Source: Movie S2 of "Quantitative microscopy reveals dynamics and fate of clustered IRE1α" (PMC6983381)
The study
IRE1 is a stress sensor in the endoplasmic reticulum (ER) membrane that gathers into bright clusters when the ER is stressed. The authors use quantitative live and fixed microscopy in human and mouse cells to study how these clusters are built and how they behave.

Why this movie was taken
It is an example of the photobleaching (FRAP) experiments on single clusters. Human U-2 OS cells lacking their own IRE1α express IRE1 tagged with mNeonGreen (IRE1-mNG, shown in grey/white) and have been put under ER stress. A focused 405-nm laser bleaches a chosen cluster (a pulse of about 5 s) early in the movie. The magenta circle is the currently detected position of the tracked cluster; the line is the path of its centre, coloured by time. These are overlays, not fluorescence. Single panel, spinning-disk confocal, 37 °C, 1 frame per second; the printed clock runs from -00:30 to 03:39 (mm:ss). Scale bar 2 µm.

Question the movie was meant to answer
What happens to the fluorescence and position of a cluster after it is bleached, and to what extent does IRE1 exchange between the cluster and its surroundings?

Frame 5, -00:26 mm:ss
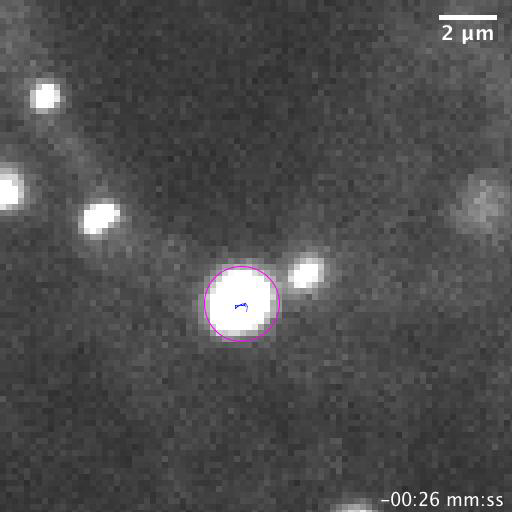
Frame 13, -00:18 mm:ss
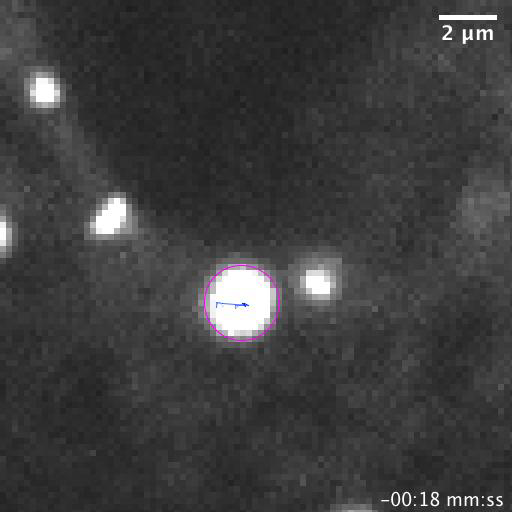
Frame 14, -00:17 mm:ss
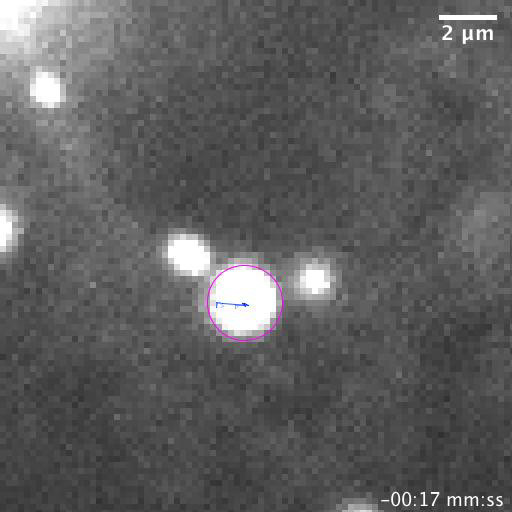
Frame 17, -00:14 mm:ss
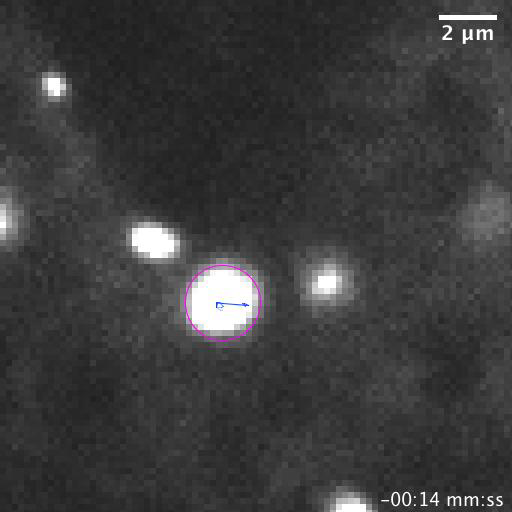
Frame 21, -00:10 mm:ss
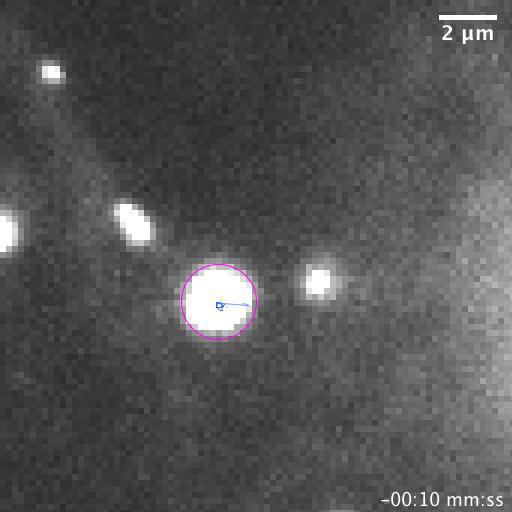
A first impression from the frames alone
The earlier one-sided glows may be other bleach pulses just outside the crop, so the ER pool may have been partly bleached before the measured pulse. Frames: a glow fills one corner at -00:17 and is weaker at -00:16. Another lights the opposite side at -00:10, is weaker at -00:09 and has faded within about four seconds. The on-target glow at -00:04 to -00:02 behaves the same way: sudden onset, diffuse halo, raised field background and decay over seconds. Field-wide rises near -00:26 and 00:15-00:20 could be more distant pulses. The cluster nearest the corner glow has a smaller saturated core at -00:14 and -00:10 than at -00:18. Inference: several clusters in a larger field were bleached in turn. The notes treated these glows as stray light unrelated to this pulse. If they were pulses, the ER supply and some reference clusters were already partly dark, and exchange would be underestimated.

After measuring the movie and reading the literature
Two side glows look like extra bleaching pulses
In this one movie, both edge glows (2 of 2) leave the cell membrane beside them darker, so they are very probably extra laser bleaching shots at neighbouring spots, which dimmed about 14-20% of the visible free protein signal before the main shot.

This movie follows one stressed-ER cluster of IRE1 after a laser bleach. The first reader suspected that earlier edge glows were other bleach shots. No trigger log or uncropped movie was available, so the cause stays inferred; what can be tested is whether the ER beside each glow is darker afterwards.

It is, for 2 of 2 local glows. The dark nucleus, used as a haze meter, steps up eight times. Two off-target steps have a clear side: the top-left corner at frames 14-16 and the right edge at 21-24. Both start abruptly and fade while on, like the annotated pulse. With clusters masked, ER near the corner then falls from 65.2 to 48.4 grey and at the right edge from 59.9 to 48.9. The most-lit blocks lose 3.6 and 5.1 grey more than the rest; in 11 quiet comparisons the same blocks never exceeded 0.9.

Some measurements go the other way. Across the whole field, glow strength does not predict loss at 14-16 and only weakly does at 21-24. The right edge never refills, and the corner refills only if nuclear haze is subtracted. None of four flat events leaves local loss, so calling those distant pulses is only plausible. The nearest cluster's shrinkage is within its earlier fluctuation.

The paper makes the pulse explanation ordinary: the beam is mirror-steered and 'one or a few' clusters per cell are bleached. In Movie S3 the same laser steps through three sites within seconds. No second FRAP movie was available.

The first reader's consequence is right in direction but small. Before the target pulse, visible ER signal drops by 14-20%, depending on background. Most robust loss follows the right-edge glow. Near the target, ER recovers to at best about half of its earlier level, chiefly because the target pulse clears a wide disc. If recovery scales with supply, which is untested, earlier shots cost about 1.2-fold and all local loss at most about 2-fold at mid-recovery. The published 4.6% would still be under about 10%, and photoconversion supports a static core independently. Pre-bleach saturation prevents measuring this cluster's own recovery fraction.

Errors from finite pools and repeated bleaching are well described, and the source discloses multi-cluster bleaching. What is left as new is a caution about this one movie: two probable undeclared pulses come before its measured one. Raw Zenodo movies would settle it.

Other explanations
1) Lamp or camera-gain fluctuation: about 2% for the two local glows, which are steeply graded and followed by local darkening. For the flat events about 30%; their lack of local loss counts for it, their partial decay against it.

2) A bright object drifting past: about 2%. Single-frame onset, haze across the field and decay on a pulse schedule argue against it.

3) Stray light from the target's own pulse: about 1%. The glows precede it by 13 and 6 frames.

4) ER movement or focus change, coinciding with each glow, explains the darkening: about 5%. Against: 11 of 11 quiet comparisons are smaller for both regions. For: the right edge keeps darkening and does not refill, and clusters visibly move.

5) For the long decline after the target pulse (about 5.1 at frames 100-110 and 2.2 at the end, from 7.4): imaging bleaching, redistribution into bleached areas, focus change or distant pulses are not separated. Frames 1-13 show no nucleus-subtracted decline (10.4, 10.6, 10.7).

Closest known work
Nearest: PMC6983381 (source, opened). Same: several clusters per cell are bleached with a steered 405-nm laser. Left over: that in Movie S2 two such pulses visibly precede the tracked cluster's pulse and lower the visible ER signal first.

PMC5910415, PyFRAP (opened): warns that FRAP analyses wrongly assume an infinite fluorescent pool and unbleached surroundings. Same principle; differs in treating diffusion estimates from single bleach windows.

PMC6268795, FRAP/FLIP review (opened): repeated bleaching lowers fluorescence outside the target; FRAP bleaching lowers total fluorescence. Same effect, general.

PMC4446327 (opened): normalisation and photofading corrections for mobile fraction; not multi-site bleaching in the passages read.

PMC9217129 (opened): same group; single-molecule diffusion agrees with their free-IRE1 FRAP; the passages returned do not revisit cluster FRAP.

PMC3415426 (not opened; opening only): imaging bleaching in FRAP.

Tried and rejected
Nearest-cluster shrinkage as proof: weak, area already 290-641 px before the corner glow. Corner refill as proof of mobile IRE1: withdrawn, depends on background subtraction, and the right edge does not refill. Field-wide dose relation: none for 14-16, weak for 21-24. Local loss after flat events: 0 of 4. Source direction of flat events: gradients too small. Matching the movie to Fig. 4A or 4C: not established. This cluster's mobile fraction: not measurable, saturated before bleaching. A jump in recovery at frames 45-52: none, spot minus ring 9.2, 10.4, 11.3, 10.7, 12.3.

